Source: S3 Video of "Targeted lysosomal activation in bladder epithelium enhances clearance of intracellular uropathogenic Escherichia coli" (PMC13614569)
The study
The authors grow bladder organoids and cell monolayers from mouse and human cells, infect them with UPEC, treat them with antibiotics, and test whether OM-89, a bacterial lysate used against recurrent urinary infections, changes the outcome.

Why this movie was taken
It shows the control condition (PBS instead of OM-89) in a human organoid, grown from primary bladder epithelial cells (H-6215) as layered epithelium around a central lumen. The organoid, stained with CellTracker Red, is shown in blue; UPEC strain CFT073 carrying sfGFP, microinjected into the organoid, is shown in magenta. By the paper's protocol, ampicillin (10x MIC) is given from 4 to 7 h post-infection and then washed out; imaging is at the end of the following phase, about 10 h post-infection. Fluorescence microscopy, 25x water objective, z-stacks with 1 µm steps. Single panel, no printed clock. The caption says time-lapse, but the first and last frames look almost identical, so the movie may instead step through depth or views of one time point; this is unsure. Scale bar 30 µm.

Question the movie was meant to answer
Where in the organoid are bacteria found after the antibiotic has been removed?

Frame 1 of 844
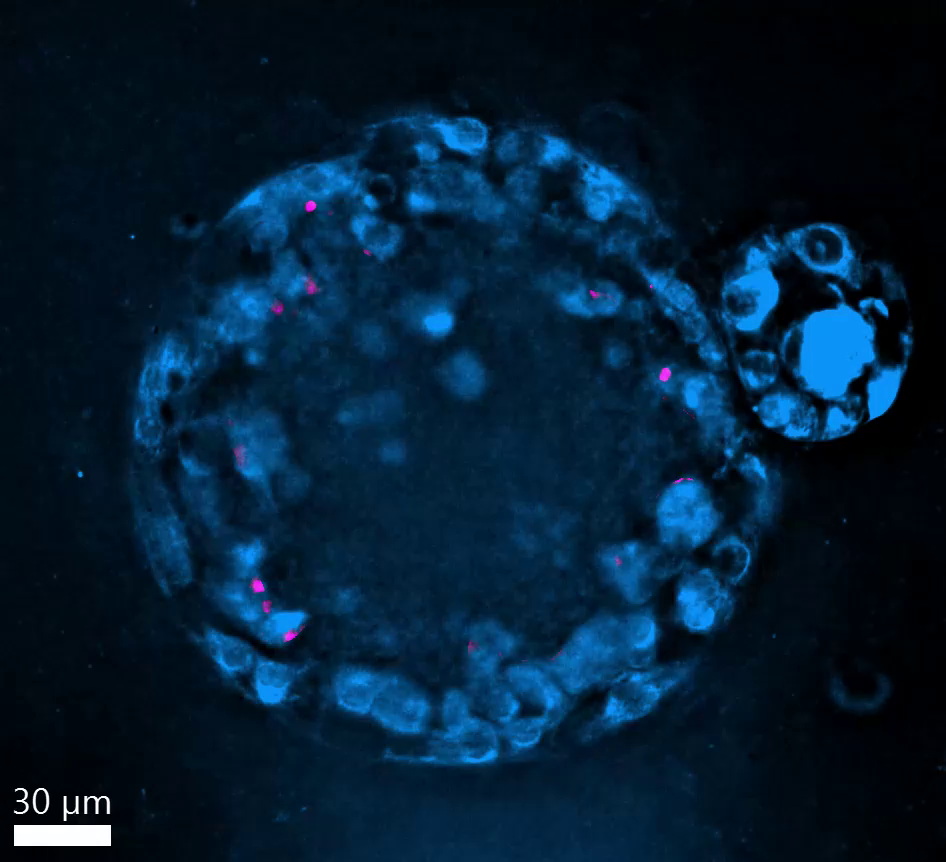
The bladder epithelium is a layered barrier: basal cells renew it, and the cells facing the lumen differentiate to meet the urine. In this human organoid, about 200 µm across, CellTracker shows a wall of one to several cells around a wide lumen, which holds a few rounded, faintly stained bodies, probably shed cells. UPEC injected into that lumen would meet the lumen-facing surface first. In mouse bladder, they bind it through type 1 pili and enter the cells (PMC3965547). Ampicillin blocks wall synthesis in growing bacteria, but in a human bladder-chip some bacteria inside cells outlasted it and regrew afterwards (PMC8354636). This PBS control asks where they remain after washout.

Here the sfGFP signal is sparse: about a dozen foci in or along the wall, with the central lumen clear. Most coincide with stained cells, and one is only a thin arc that ends sharply at the edge of a rounded cell, so this view may show just the signal that overlaps CellTracker. It therefore cannot yet argue that surviving bacteria are confined to tissue. Compact spots of 3–4 µm are wider than a single rod and may be small clusters. No sfGFP is visible in the smaller neighbouring organoid. One plane cannot separate bacteria inside cells from those on them, and stable sfGFP can outlast viability.

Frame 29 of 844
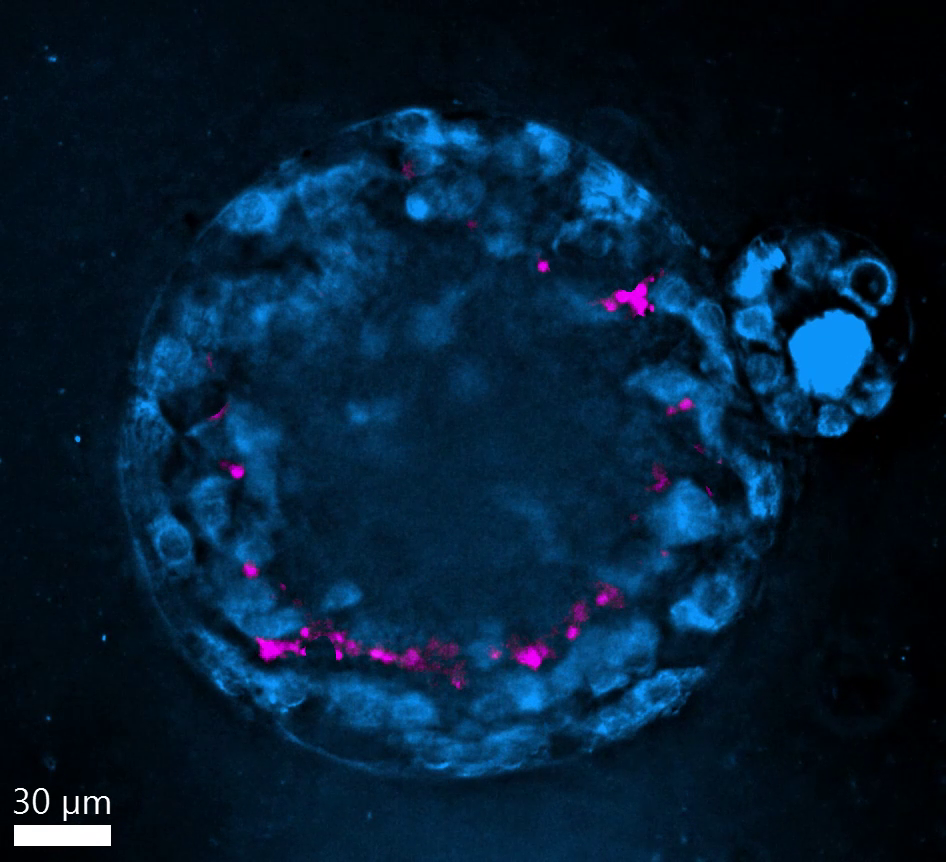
UPEC are far more abundant at this epithelium than the sparse foci in the first note suggested, and most lie outside brightly stained cell bodies. They form a broken band about 110 µm long on the lumen-facing side of the wall, while the central lumen stays nearly clear. A branched cluster roughly 18 µm across sits where the wall borders the smaller organoid, probably bacteria packed in a recess or between cells. Bacteria held against or within the tissue would be expected to remain here, but their position at the inner edge fits attachment to the surface as well as entry into superficial, poorly stained cells.

The sfGFP area rises about 7.6-fold between frames 3 and 5 while the epithelial cells and even the loose luminal bodies stay put. Foci already visible keep much the same brightness, and the new signal is mostly beyond stained cells. The opening view therefore probably displayed only sfGFP that coincides with CellTracker, and the rise is not regrowth. Afterwards, cell outlines change throughout both organoids and luminal bodies fade, which favours stepping through depth. The later gain and loss of foci therefore cannot be read as bacterial movement or death.

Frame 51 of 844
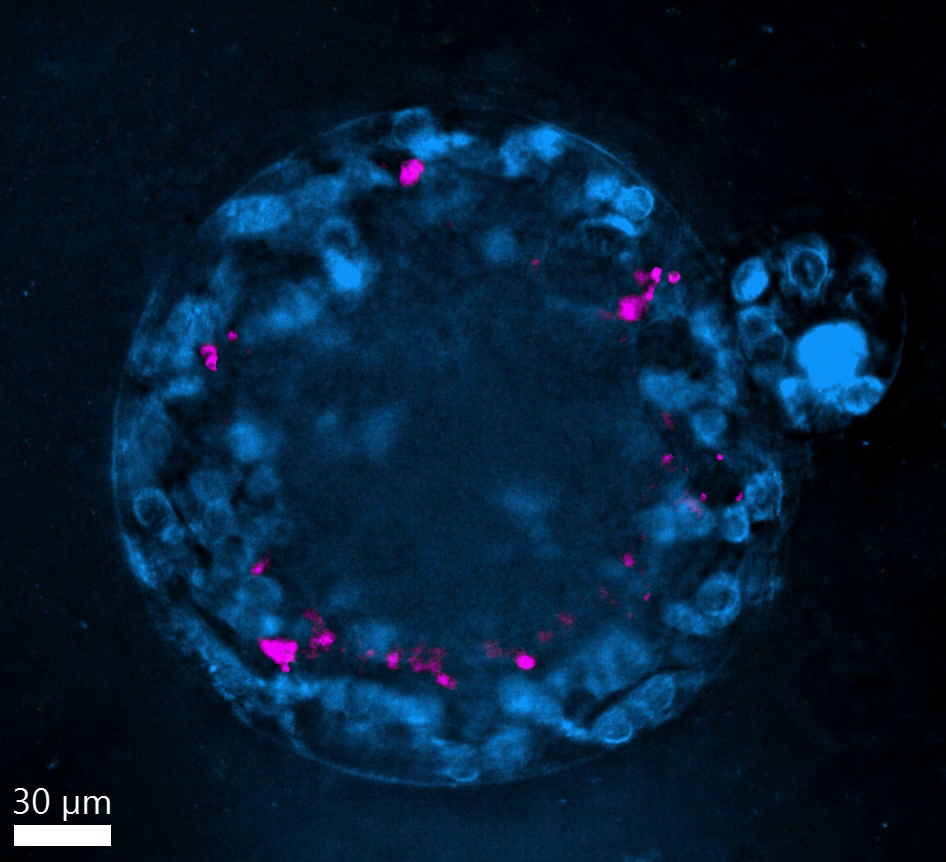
Some UPEC lie inside the layered epithelium, not just on its lumen-facing surface. Three small sfGFP foci line the rim of an unstained pocket about 11 µm across within the wall, the outermost about 12 µm from the organoid's outer edge. Near the smaller organoid, the branched cluster now continues outward as a chain of spots between faintly stained cells, and a compact 7–9 µm cluster sits in the wall at the far upper side. These positions weaken simple attachment to the main luminal surface as the whole explanation. The pocket could be a gap between cells, a small side lumen or a large vacuole; without a membrane marker, bacteria around it cannot be called intracellular.

Epithelial cell profiles change in both organoids along with the bacteria, and the large outline widens slightly, so this is probably a deeper section nearer the equator. The thinner luminal band therefore does not show bacterial clearance, nor the wall clusters regrowth after ampicillin.

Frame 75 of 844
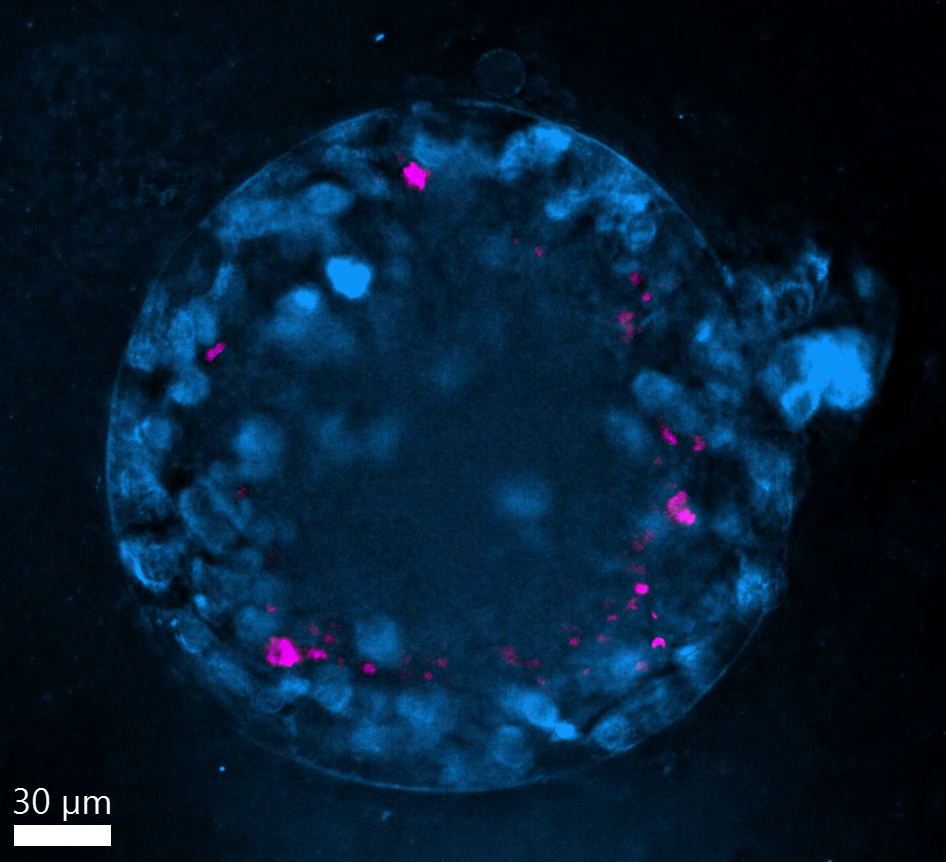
UPEC persist as compact groups in the tissue, and one of them now coincides with an epithelial cell. Beside the unstained pocket, a faint speckle over a CellTracker-stained cell resolves into a lobed sfGFP cluster about 10 µm across, large enough to hold many bacteria. That overlap fits a group inside the cell, like the intracellular communities known from mouse bladder, but bacteria pressed onto its surface could look the same. The clusters in the far upper wall and at the lower inner edge remain in view throughout, so they probably extend through several sections.

The foci around the pocket vanish quickly while the pocket itself persists, and the branched cluster fades to dim spots. Meanwhile the large organoid widens slightly as the smaller one's cells blur out. Opposite trends in neighbours strengthen the depth reading, so neither change shows killing or migration. The central lumen remains nearly free of bacteria.

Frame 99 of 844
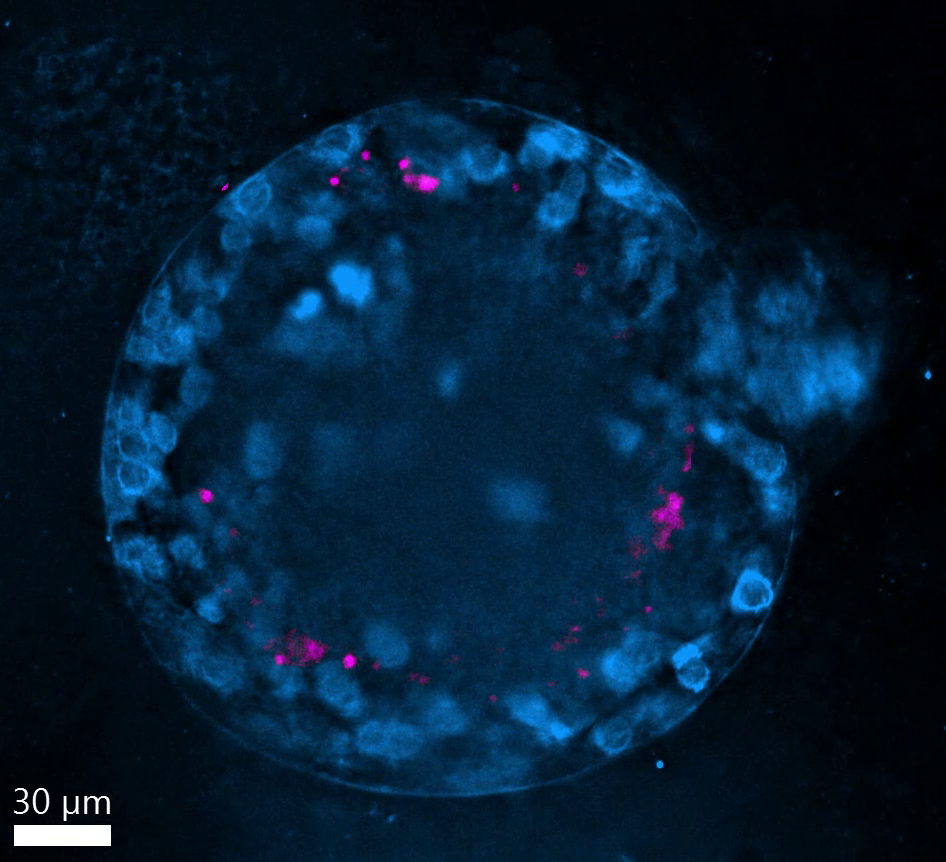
UPEC fill irregular spaces along the inner edge of the epithelium as well as sitting in compact groups. The lobed cluster facing the smaller organoid grades into a ragged body about 17 µm long, with a thin tail toward the junction. It lies beside a wide unstained gap, and no stained rim encloses it. This weakens the earlier suggestion that it is a community inside one cell, and fits bacteria along a cell edge or cleft equally well. The cluster at the lower inner edge loosens into a speckled patch with two strong foci.

In the upper wall, small foci appear beside the persistent cluster, and one lies at the organoid's outer, basal boundary. It may mark passage across the wall, or bacteria left by the injection.

Wall cells sharpen into distinct rimmed profiles, mainly late in the interval, as the smaller organoid blurs further. That again favours a new depth, so the loosening clusters do not show dispersal.

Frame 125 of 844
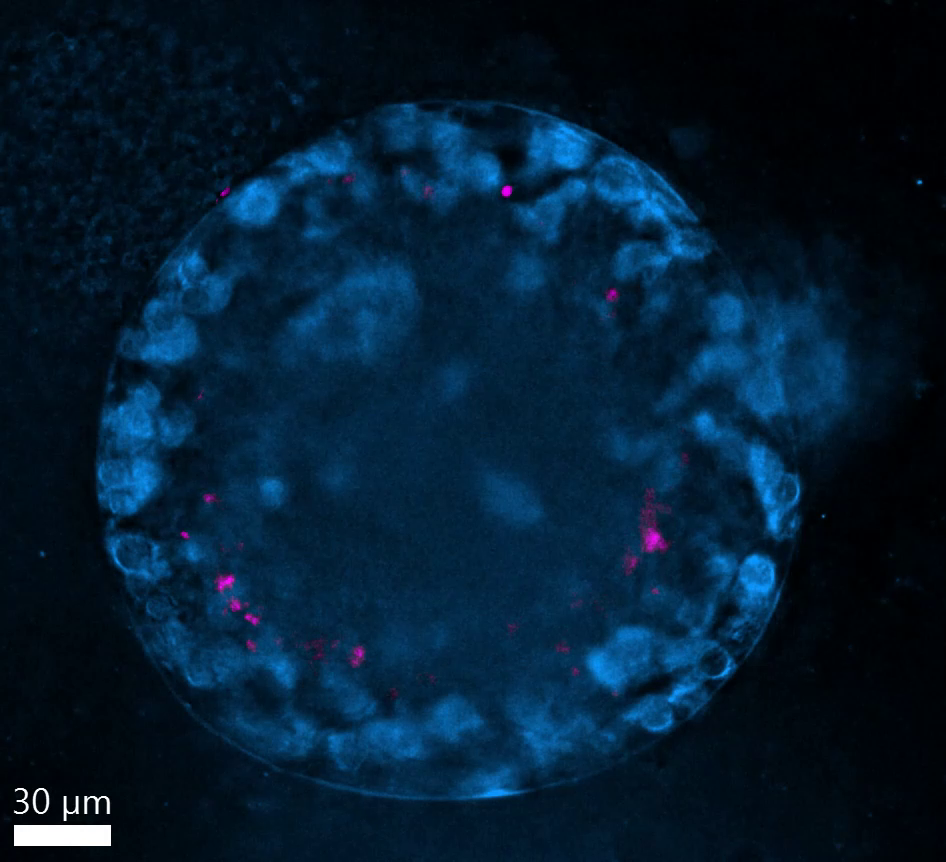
UPEC remain in patches around the epithelium, and each patch has limited depth. The long-lasting upper-wall cluster fades to faint specks, while a compact focus 3–4 µm across brightens nearby, beside an unstained gap between wall cells. On the opposite side, a broken chain of foci about 20 µm long appears along the ragged inner edge, next to the dimming speckled patch. Clefts where the lining is uneven could shelter bacteria from being washed away, though ampicillin should probably still reach them there. Bacteria inside cells are only partly protected: in a human bladder-chip, ampicillin eliminated some but not all of each intracellular community (PMC8354636).

In the lumen, the two strongly stained bodies fade and leave a pale mass about 40 µm wide, already faintly visible around them. It could be a shed, umbrella-like superficial cell or a clump of debris. It carries no visible sfGFP, so this section shows no bacteria leaving with shed material.

Wall cell profiles change along with these signals, again favouring depth over killing or spread. The focus at the basal boundary persists, making a stray noise signal unlikely.

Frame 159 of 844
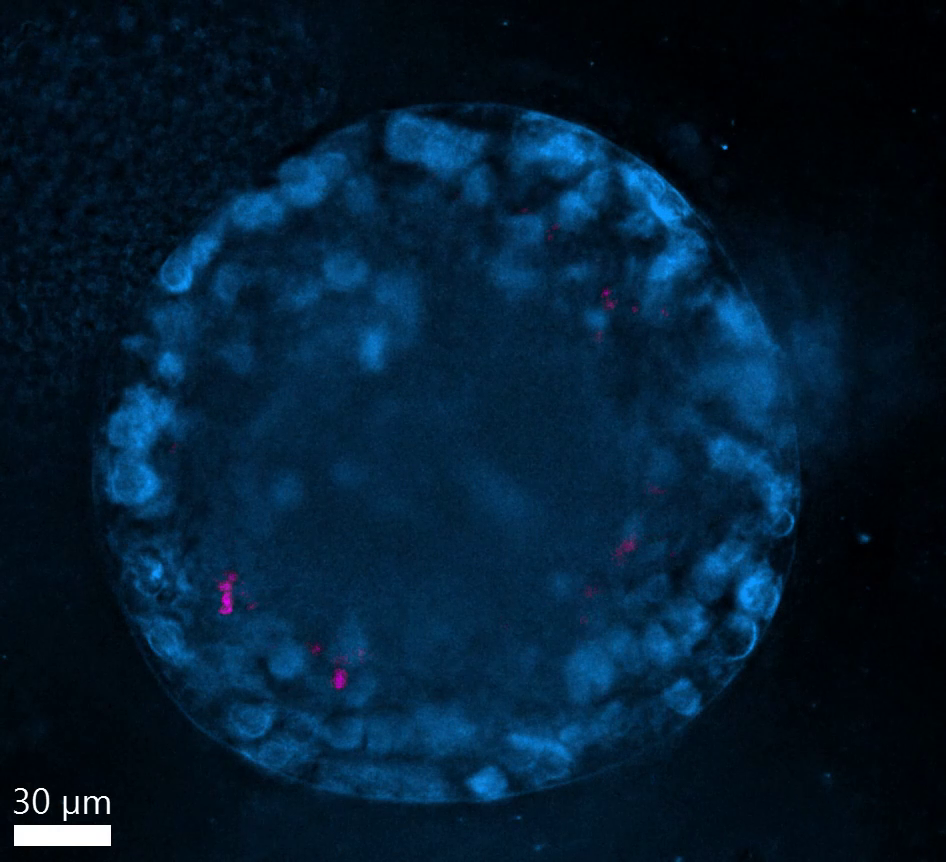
UPEC still occupy small, separate niches along the inner epithelium rather than a continuous layer. On the side away from the smaller organoid, the broken chain gives way to a compact column about 12 µm long, luminal to the sharply outlined wall cells. Nearby, a focus about 6 µm long now overlaps faintly stained cells. Such packed groups could be small colonies seeded by a few survivors, but the movie does not show them dividing. In the upper wall toward the smaller organoid, weak foci flank a small stained body, suggesting bacteria on or beside a cell.

The bright upper-wall focus and the one at the basal boundary fade within about 17 frames, while the junction-side cluster thins to a dim streak. Neighbouring cell profiles also change and the smaller organoid nearly disappears, so these losses again fit depth better than death or escape.

The pale luminal mass now includes several rounded profiles near the wall, so my suggestion of one shed umbrella-like cell is less likely than a loose cell group or an inward bulge of the lining. It still lacks sfGFP.

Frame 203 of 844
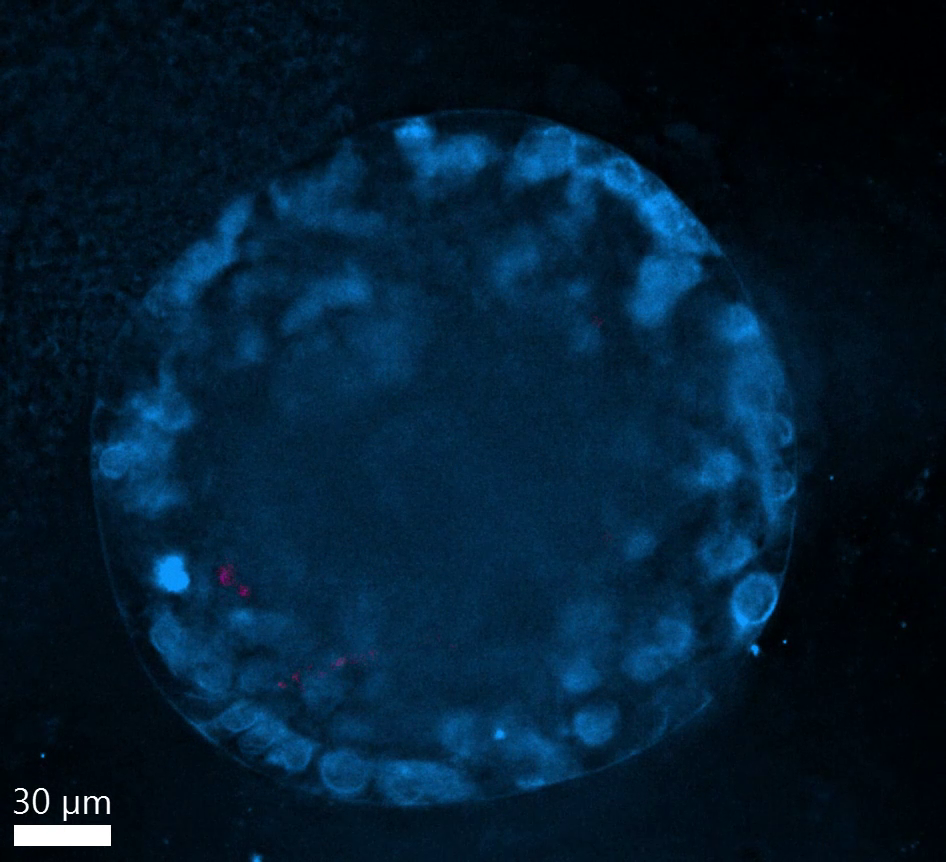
The remaining UPEC sit at the luminal side of the epithelium, about 30–35 µm in from its outer boundary. The organoid has stopped widening and is now very slightly narrower, so this section is probably near its equator, where the wall is cut nearly crosswise and depth within it is easiest to judge. The compact column loosens into two foci, and the lower group gives way to a broken line of dim specks across faintly stained cells. In the upper wall, small foci brighten and then nearly vanish. Fewer bacteria in this plane, or weaker signal from deeper tissue, explains this better than killing.

Within the wall beside the two foci, a mottled cell gives way to a very strongly stained, lobed body about 11 µm across. It may be a shrunken, dying cell with concentrated CellTracker; infected bladder cells are known to die and shed. However, it carries no visible sfGFP, so infection cannot be blamed, and sectioning through a different part could also produce the change.

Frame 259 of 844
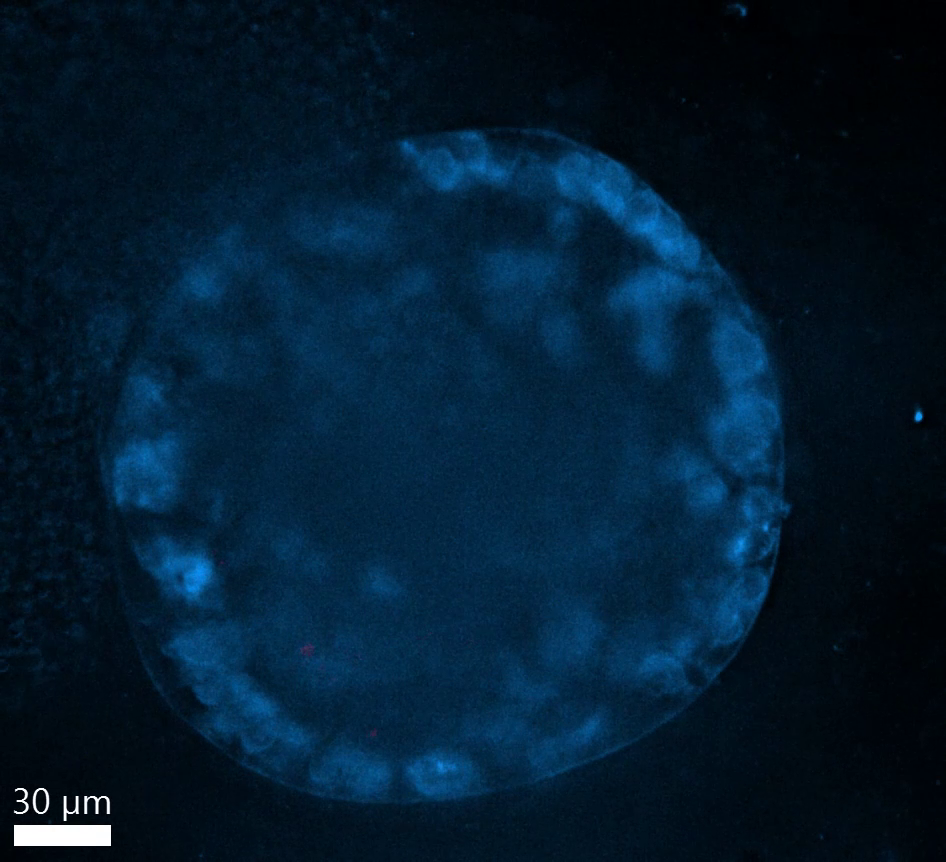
UPEC become scarcer in this section, and the last ones remain tied to the epithelium. The two foci near the strongly stained body fade first. The broken line below them briefly brightens, gathers into two foci, then leaves one weak spot about 34 µm inside the outer boundary. A second speck appears about 20 µm in, just luminal to the outermost cells, so it may lie between epithelial layers. The organoid narrows from about 218 to 210 µm, fitting sections beyond the equator, not clearance.

The strongly stained body shrinks to a rounded core, and a paler stained cell emerges around or behind it, with a small unstained spot. It may be condensed debris engulfed by a neighbour, as epithelia can do with dying cells, or a compact cell overlapping one; it still lacks sfGFP.

On the side where the smaller organoid lay, rimmed cells form a near-continuous outer row with lobes projecting into the lumen, and show no clear bacteria. The wall across from it dims and loses its outlines, so weak bacteria there could be missed.

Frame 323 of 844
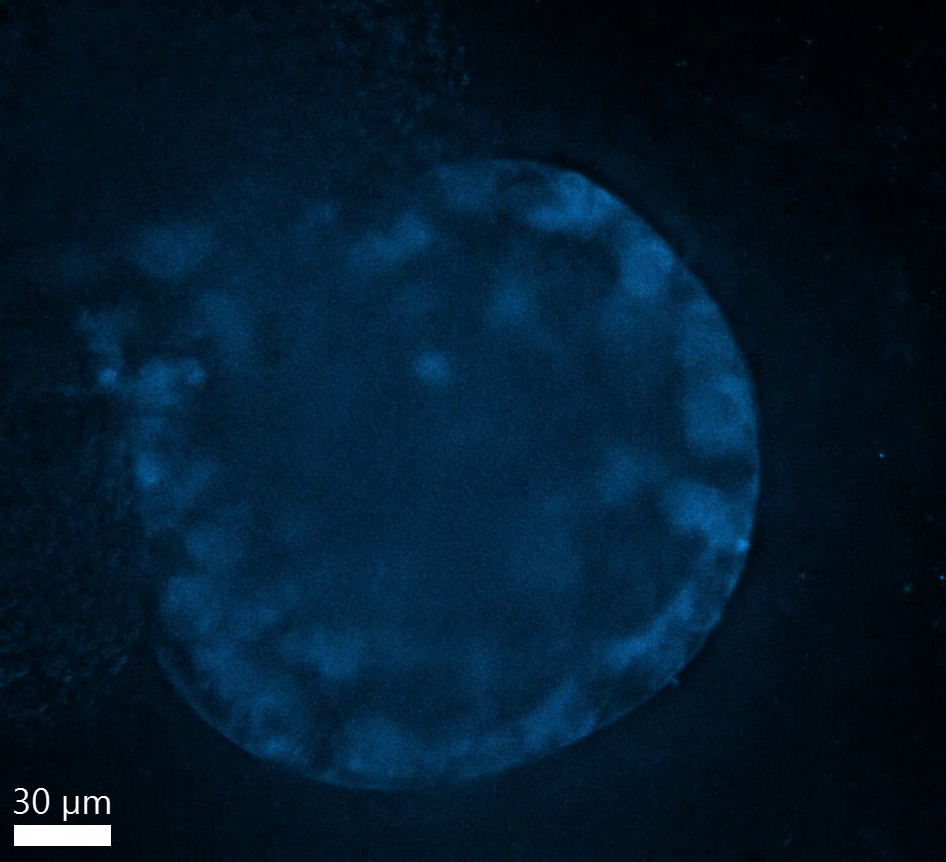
No UPEC can be seen in this part of the organoid: the last two sfGFP foci are gone within about 11 frames and none replace them, in the wall, the lumen or the stained bodies. The organoid's height falls from about 208 to 194 µm, so these are probably sections toward its far cap. Bacteria therefore look patchily distributed around the epithelium, although dimmer signal from deeper tissue could hide weak ones.

The epithelium is not equally enclosed all round. On the side where the smaller organoid lay, and below, it keeps a smooth basal outline with lobed cells behind it. On the opposite side, stained cells come into view from about frame 281, with some projecting roughly 15–20 µm beyond the wall, so they are not remnants of the contact with the smaller organoid. They could be an outgrowth, another contacting cell group or a disrupted site such as an injection track; nothing here shows cells migrating out.

The strongly stained core loses its brightness early, leaving a paler cell profile. Late on, a body about 10 µm across sharpens in the lumen, probably a shed cell, without sfGFP.

